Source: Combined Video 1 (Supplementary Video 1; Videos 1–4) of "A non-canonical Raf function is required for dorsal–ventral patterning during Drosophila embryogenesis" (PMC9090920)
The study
The authors examine what the kinase Raf does in the early fly embryo, using Raf926, a new allele with a 17-nucleotide deletion that causes a frameshift and early stop codon. Mutant embryos come from mothers whose germline carries only the mutant allele.

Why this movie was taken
To follow living embryos through early development. Four labelled panels. Top left, Video 1, lightsheet: otherwise wild-type embryo overexpressing Raf926-mCherry (red; Arm-Gal4 and Daughterless-Gal4 drivers), a test for dominant effects. Top right, Video 2: Raf926 mutant with GFP (green; Tubulin-QF2>QUAS-GFP); the legend also lists Myr-Tomato (membrane). The frame label says confocal, the legend lightsheet. Bottom left, Video 3, Raf926 mutant, and bottom right, Video 4, wild type, both lightsheet: Utrophin-GFP (green, F-actin) and Histone-RFP (red, nuclei). Scale bars: 50 µm (Video 2), 40 µm (Video 3). Only Video 2 has a clock, 00:00:00 to 00:17:17 in the supplied frames, units not stated. Panels may not be synchronised.

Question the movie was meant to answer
How do embryo shape and tissue movements in each genotype compare with wild type over time?

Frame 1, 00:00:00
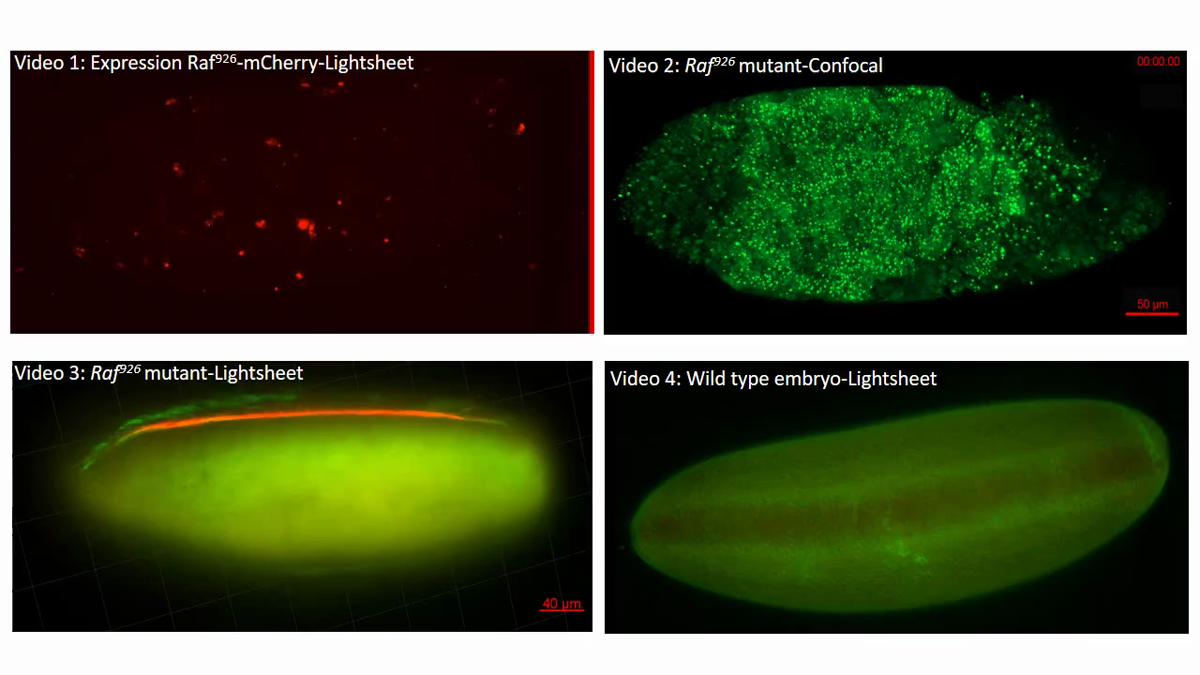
Each panel follows a Drosophila embryo, an ellipsoid of yolk whose surface nuclei become an epithelium that then folds and elongates. In wild type, maternally supplied Raf relays signals from receptor tyrosine kinases to MEK and ERK. Torso uses this route to specify both ends of the embryo, including the posterior midgut, whose invagination accompanies germband extension; EGF receptor signalling uses it later. Embryos from Raf926 germlines should therefore reveal which shapes and movements need Raf, while Raf926-mCherry tests whether the truncated product interferes with normal Raf.

The Tubulin-driven GFP mutant already has a cellular body, with thousands of labelled cells or nuclei. Its cell mass is uneven, dense through the trunk but sparse and notched near one end, so its tissue is already disorganised, though one frame cannot say how this arose. The other mutant keeps a smooth ellipsoid outline over a diffuse, probably yolk-rich interior; the bright line along one flank could be surface nuclei seen edge-on or signal from the eggshell. The wild-type embryo is smooth and unfolded, with a Utrophin-GFP-rich cap at one pole that is probably its pole cells, so it is probably before gastrulation. The Raf926-mCherry embryo is barely visible, so its transgene may not yet be on; its scattered bright spots could be local expression or material on the eggshell. The embryos may differ in age, so shape differences cannot yet be assigned to genotype.

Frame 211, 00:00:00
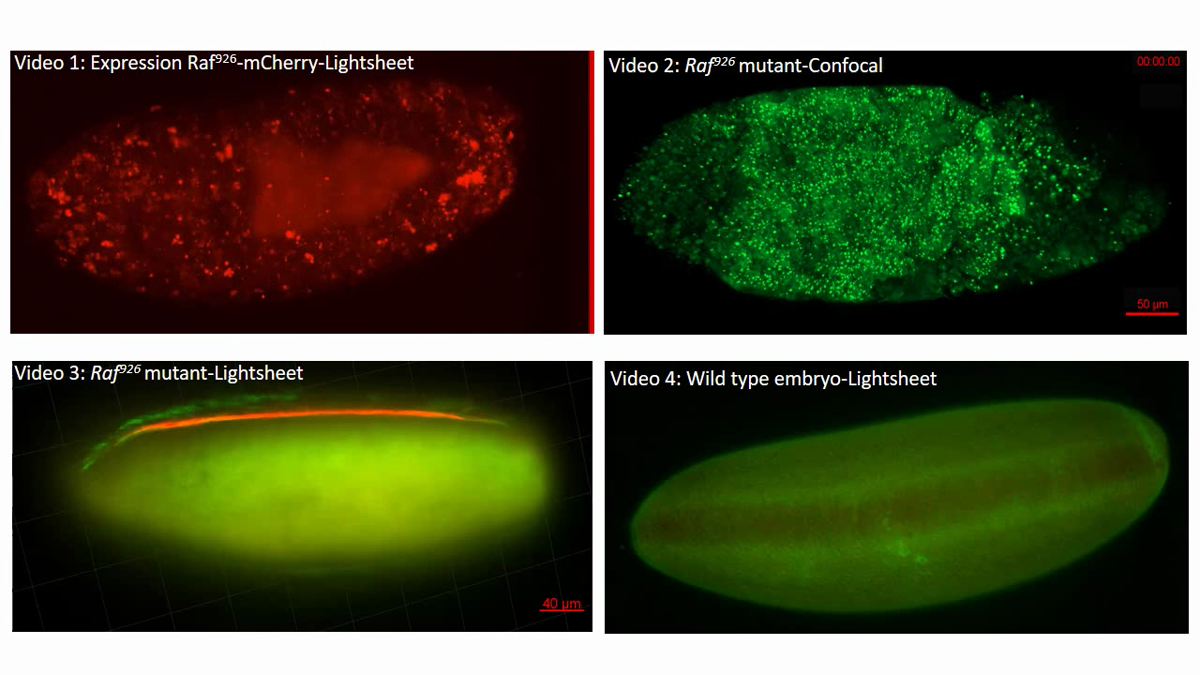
The Raf926-mCherry embryo switches on its transgene and retracts its germband. Signal stays near background at first, then rises, as expected when Gal4-driven protein accumulates and mCherry matures. It first outlines tissue bending around the tail beside a smooth, probably yolk-rich middle, the layout of an extended germband. A dorsal notch then forms behind the head and travels to near the tail, as the germband's end draws back along the dorsal side, while flank tissue resolves into fine transverse streaks. Bright puncta multiply afterwards, densest near both ends. They could be Raf926-mCherry aggregates, or acid-resistant mCherry in lysosomes, perhaps in macrophages that have engulfed dying cells. A smooth, wedge-shaped central region finally appears, probably yolk being enclosed by the midgut or still exposed beneath the dorsal surface.

The embryo therefore completes a major tissue movement with the truncated protein present, although subtler defects could escape this view. Several original spots hold their positions while tissue changes around them, so they are probably on the eggshell rather than in the embryo. The other three embryos are unchanged and Video 2's clock is stopped, so their stillness is not developmental arrest.

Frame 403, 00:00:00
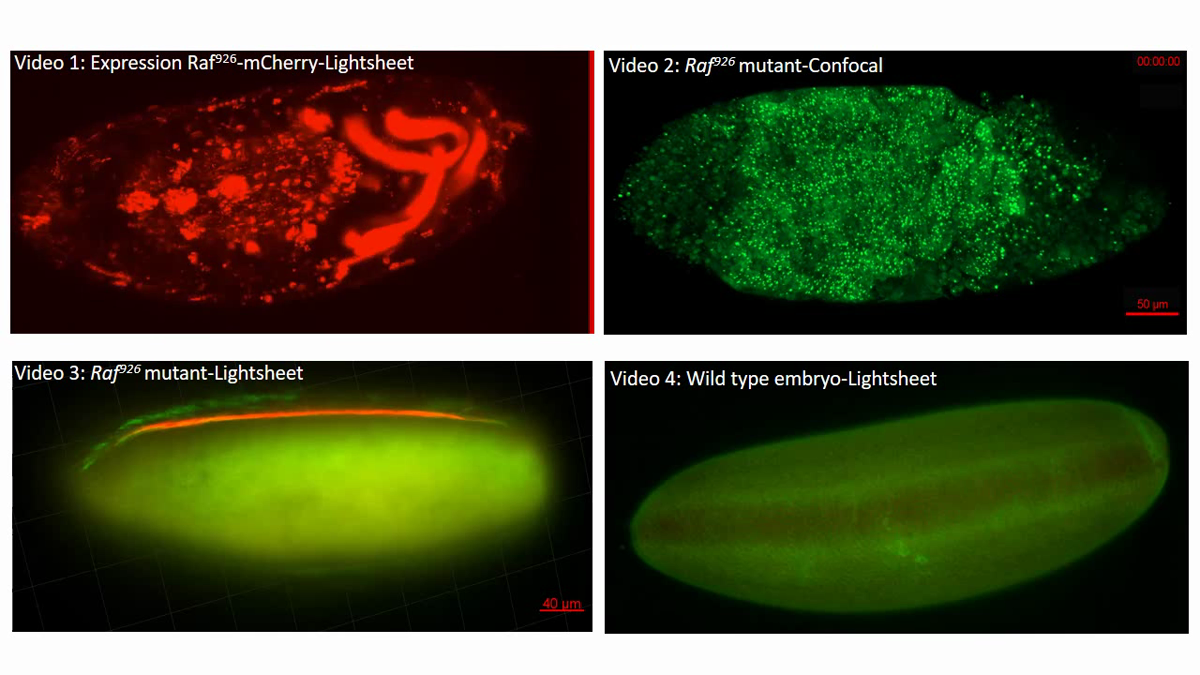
The Raf926-mCherry embryo turns its yolk-filled midgut from a sac into a coiled tube. The wedge first splits into chambers separated by narrow clefts, then these lengthen, narrow and bend into loops. This settles my earlier uncertainty: the yolk was already enclosed by midgut. In wild type, visceral muscle around the endoderm makes these constrictions, guided by Hox genes with Dpp and Wingless signals, at about stages 15–16.

The gut contents brighten steeply, probably as mCherry or autofluorescent yolk products concentrate in the lumen; the signal alone cannot separate these. Late on, the loops change arrangement abruptly and large bright clumps appear in the trunk, which suggests muscle contractions or rolling of a nearly mature embryo that bring different tissue into view.

Reaching gut coiling shows that overexpressed Raf926 does not block late organ formation, arguing against a strong dominant effect. The other three embryos remain unchanged, with Video 2's clock still at zero.

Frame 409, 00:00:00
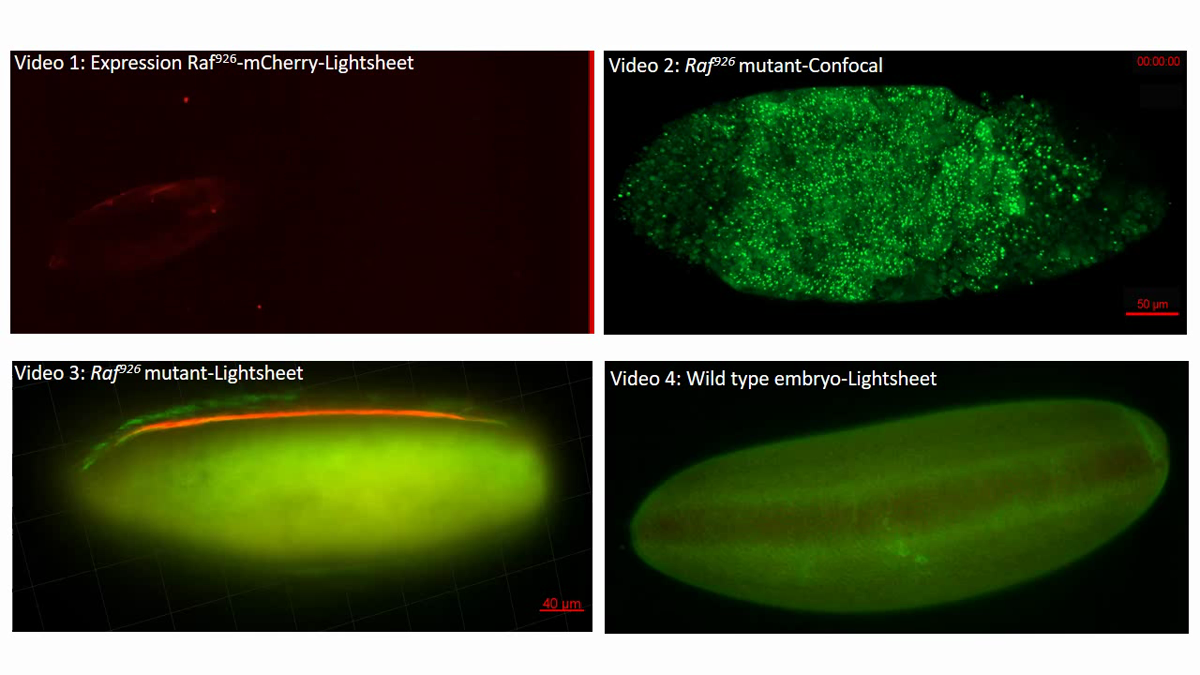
The Raf926-mCherry animal has probably hatched and left its eggshell behind. Gut loops, puncta and clumps all vanish together, leaving a faint full-length outline with lengthwise creases, as an emptied vitelline membrane would show. The scattered spots seen before the transgene came on reappear across this outline in the same arrangement, so they lie on the shell, and the shell stays in place while its contents go. Rolling of an animal inside its shell, or a simple loss of focus, would not be expected to remove every tissue and leave the shell's own spots in view.

The signal also disappears too fast for turnover of a stable protein like mCherry. The outline then gives way to a small, weak ring near one end with a few isolated spots outside it, perhaps the shell collapsed or shifted in the light sheet. Neither the tear nor a crawling larva is visible, so the larva's health is not tested here, but reaching this point argues that overexpressed Raf926 does not block embryonic development.

The other three embryos are unchanged, with Video 2's clock still at zero, so no genotype comparison is possible yet.

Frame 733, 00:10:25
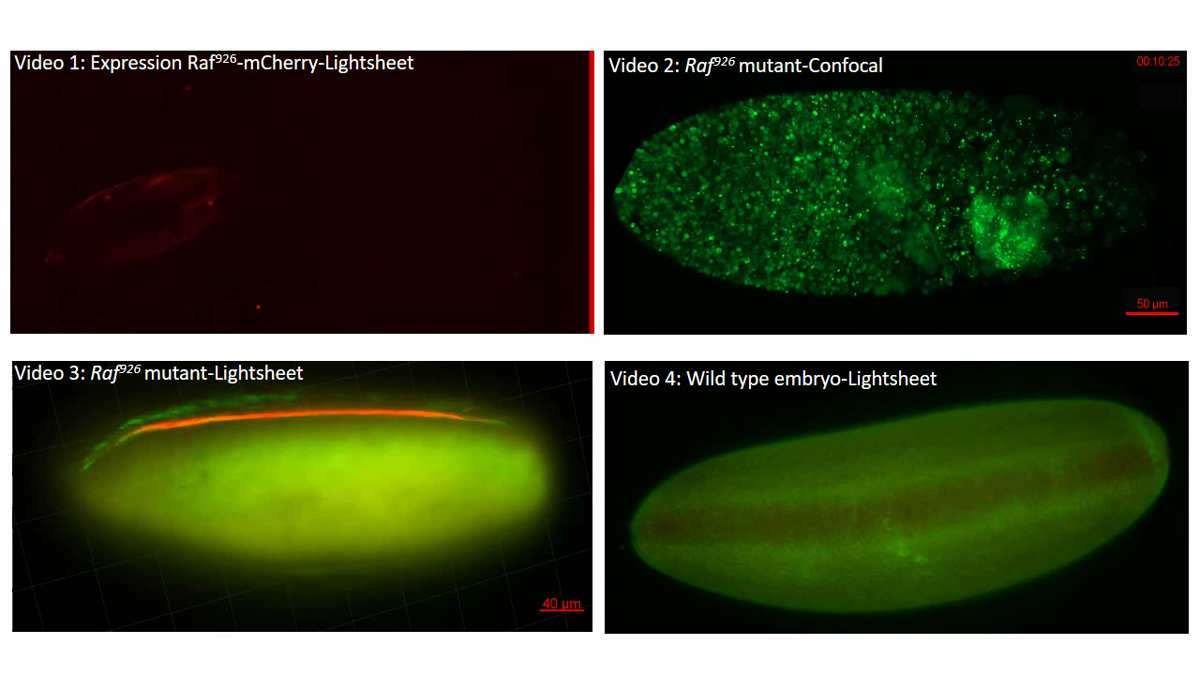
The Raf926 mutant loses its coherent tissue and becomes a bag of loose, rounded cells. The dense trunk sheet first draws back from one end, its folded edge brightening as tissue bunches up and leaving scattered round bodies behind. GFP-labelled cells near that edge then lengthen and fan out around a rounded fold while their neighbours stay round, so they are probably columnar epithelial cells buckling inward. The sheet's boundary then dissolves. By 00:10:25 rounded cells fill most of the embryo, with a compact bright clump near the depleted end that could be surviving internal tissue or aggregated cells.

The retraction resembles germband shortening, but the sheet breaks up rather than forming segments. In other fly studies, EGF receptor signalling, which acts through Raf and ERK, restrains the death gene hid in the epidermis (PMC6231689), and without the receptor a few dying cells set off a wave of cell extrusion that strips away the ventral body wall (PMC10108703). Apoptosis and lost adhesion are therefore likely, though neither is labelled here. Some round bodies may be yolk spheres. The largely intact outline suggests that the eggshell holds the debris.

The other panels are essentially still, so a matched wild-type comparison is still missing.

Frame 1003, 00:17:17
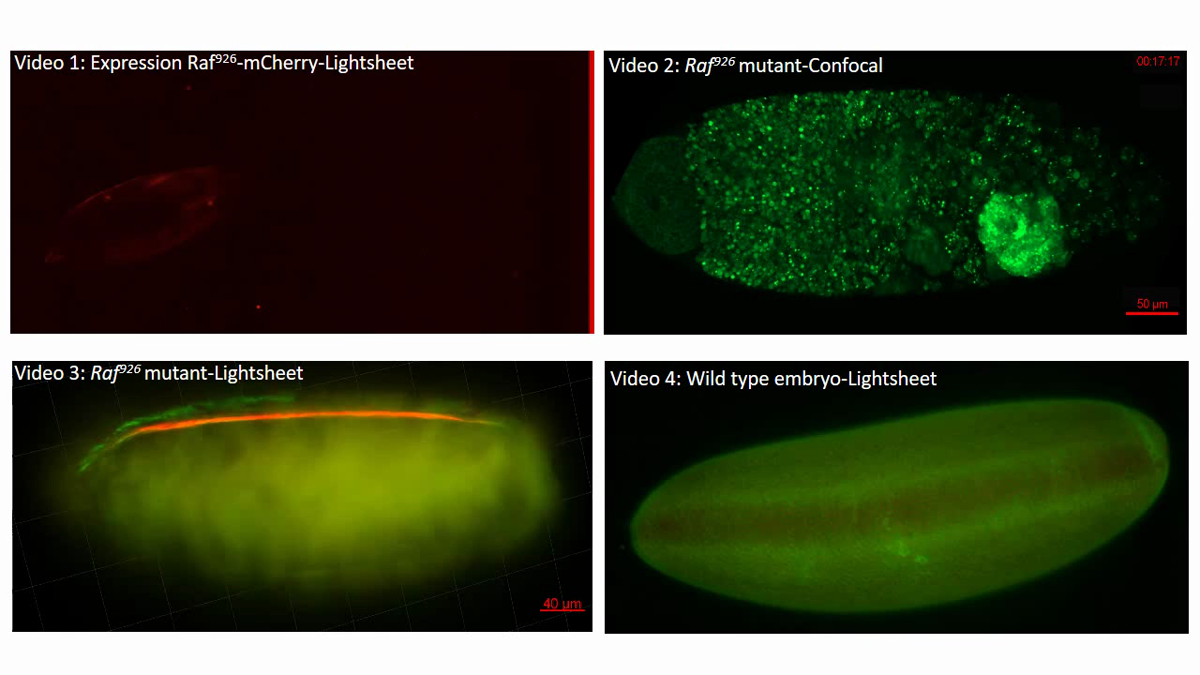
The Raf926 mutant labelled with GFP continues to disintegrate by 00:17:17, and its contents separate into distinct compartments. Loose cells gradually leave the end opposite the clump, exposing a smooth, faintly labelled cap that meets the cell mass at a sharp boundary. The cap could be yolk, leaked cytoplasm or a fluid-filled sac. The bright clump rounds up around a central hollow, so some cells probably still adhere and contract, perhaps as a gut-like remnant, although passive aggregation is possible. No segmented body re-forms.

The other Raf926 mutant begins to change only after Video 2's clock stops, confirming sequential playback. Its smooth interior dims and becomes uneven, with transverse streaks and an indented end, probably as yolk and surface tissue rearrange at the onset of morphogenesis. The bright line along its flank stays fixed throughout, so it is more likely eggshell signal than surface nuclei. Wild type remains still, so these movements cannot yet be called abnormal.

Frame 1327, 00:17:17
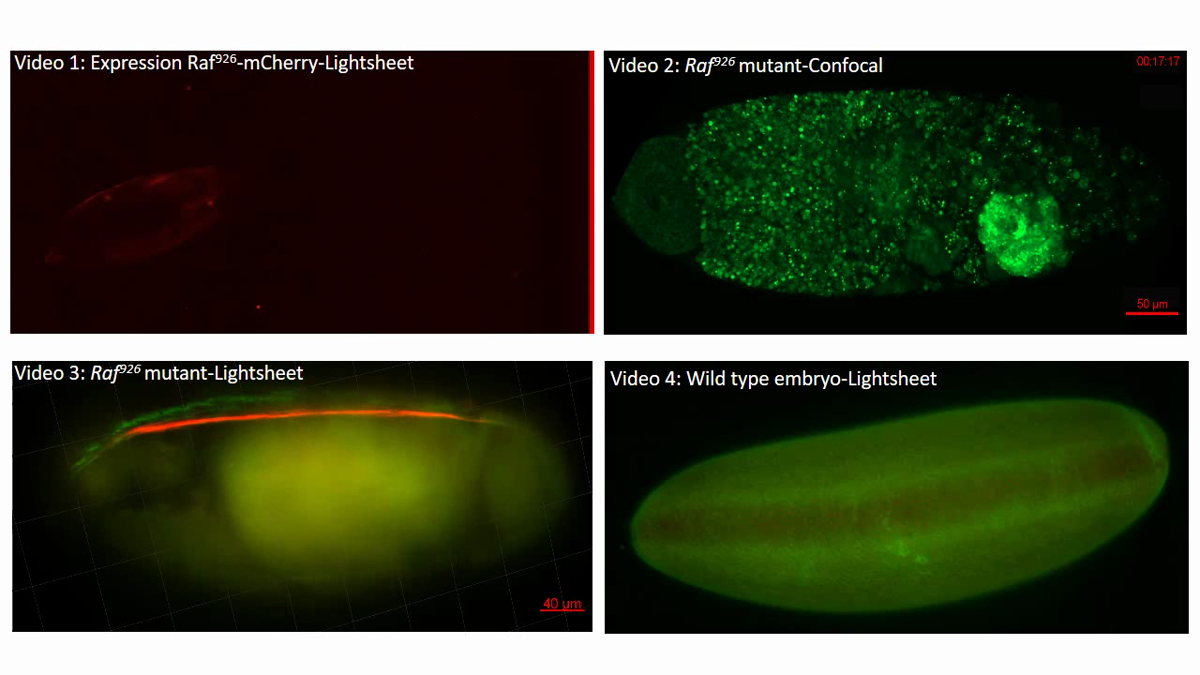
The second Raf926 mutant repeatedly rearranges its yolk without building a lasting body plan. Several transverse folds first appear toward one end while yolk crowds into the other half. The folds then fade, yolk spreads back, and a deep cleft splits it into two masses. These rejoin, and the yolk finally gathers into one rounded central mass between dim ends.

Moving epithelium probably pushes the soft yolk about. Contraction of the yolk cell's actomyosin or rolling of the embryo could contribute, and diffuse yolk fluorescence hides individual nuclei and F-actin. In wild-type flies, germband extension and retraction, then midgut closure, also displace yolk, but leave a segmented trunk and enclosed gut. Neither is recognisable here, so the mutant tissue can apparently still generate movement but not stabilise its results.

A faint rounded compartment at one end resembles the GFP-labelled mutant's cap, hinting at a shared terminal defect. Wild type is still unplayed, so that comparison remains untested.

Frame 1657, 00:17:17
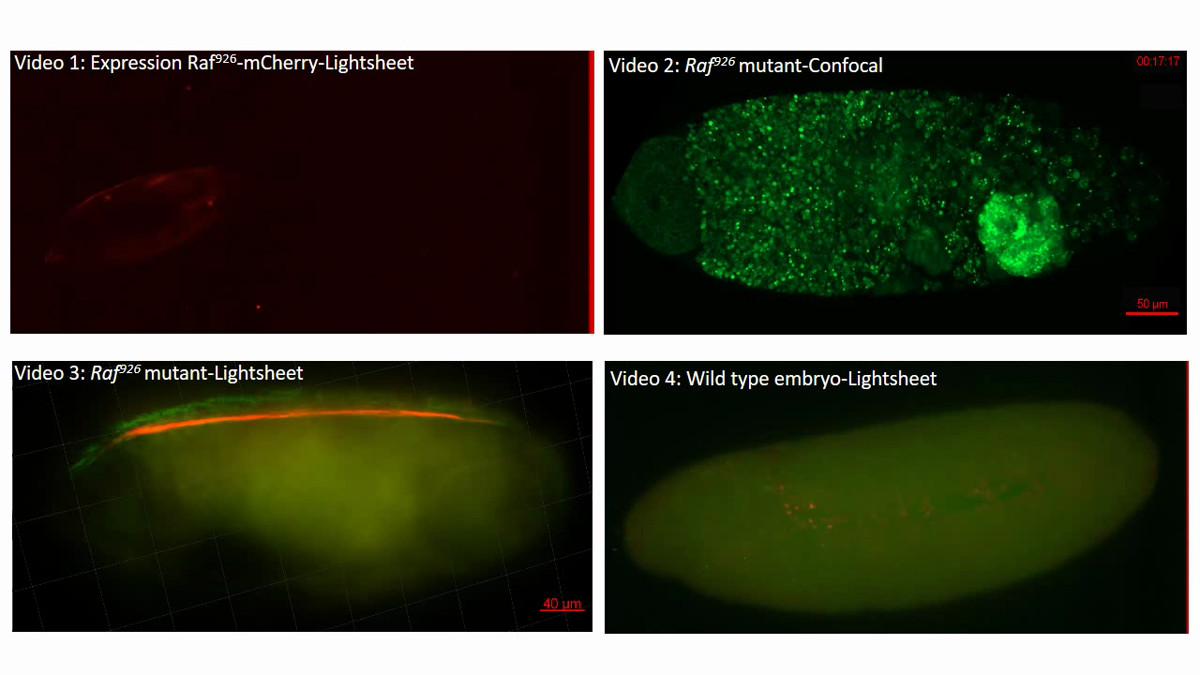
The second Raf926 mutant loses its single rounded yolk mass. The yolk first indents on the side away from the bright flank line, then spreads toward both ends and dims into an irregular body with a blurred edge. Moving tissue could be squeezing it, but a failing yolk boundary or a shift out of focus would look similar. The rounded end compartment also fades, which weakens my suggestion of a stable terminal defect. The mutant then holds still because its playback ends, so this is not evidence of death.

The wild-type embryo now plays and gastrulates. Its lengthwise Utrophin-GFP bands fade, then a bright line runs along the ventral side, probably the ventral furrow taking in mesoderm. A transverse furrow appears about a third of the way back, in the place of the cephalic furrow. Utrophin-GFP-rich pole cells leave the tail tip and ride forward along the back, from about 98% to 57% of body length from the head, while sinking inward. This is posterior midgut invagination with germband extension; in other studies that invagination needs the terminal pathway (PMC4636290). Histone-RFP puncta then line a broken lengthwise row beside dark gaps, probably the cleft between the folded germband's arms. The second mutant showed neither a lengthwise furrow nor pole cells moving forward, though blurred yolk could hide them.

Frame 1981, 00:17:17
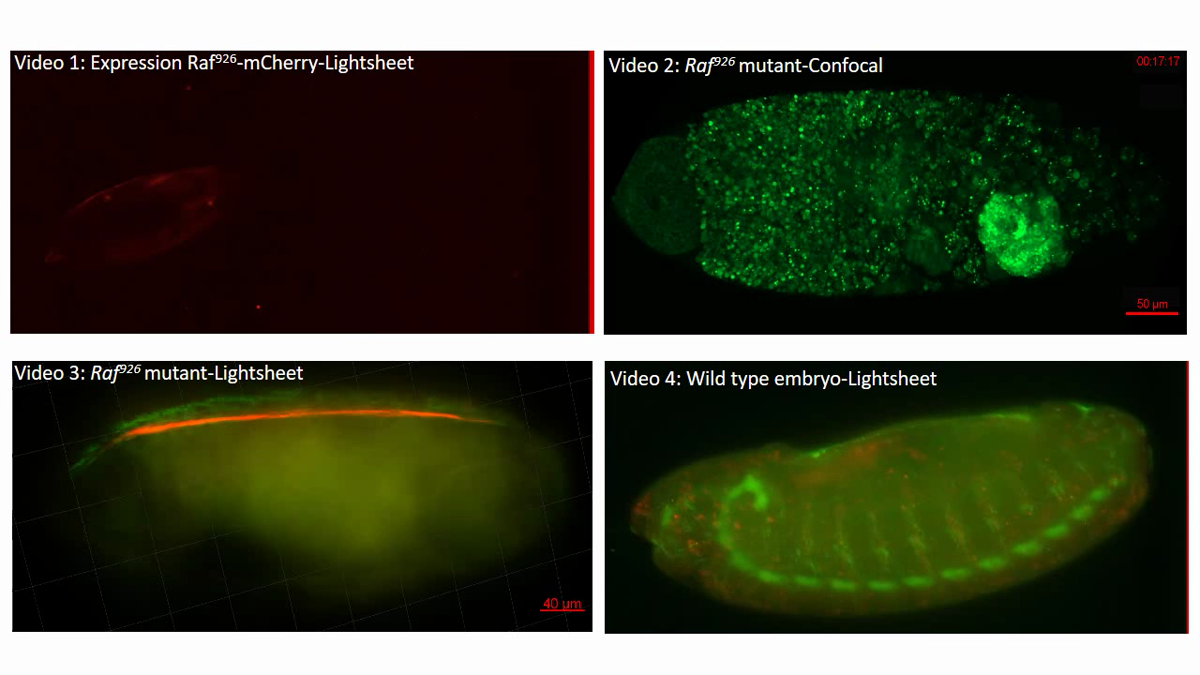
The wild-type embryo builds a segmented body and nervous system. The dark gap first widens between its punctate borders, then dark tissue reaches the dorsal side as a notch forms there and shifts tailward. This fits germband retraction exposing amnioserosa over yolk, with condensed dying cells or macrophages along the widening cleft.

Utrophin-GFP then appears in regular ventral blocks, first in the trunk and later toward the tail, joining a hooked brain structure at the head. These are probably nerve cord neuropils, where growing axons and their branches concentrate F-actin. Segmental flank stripes sharpen too, perhaps nerves, muscles or epidermal borders. Late dorsal Utrophin-GFP suggests actin assembling for dorsal closure, though no seam is seen.

Neither Raf926 mutant showed this segmented order, supporting a failure to maintain or complete body organisation. Ages and imaging planes are unmatched; the other panels stay still.

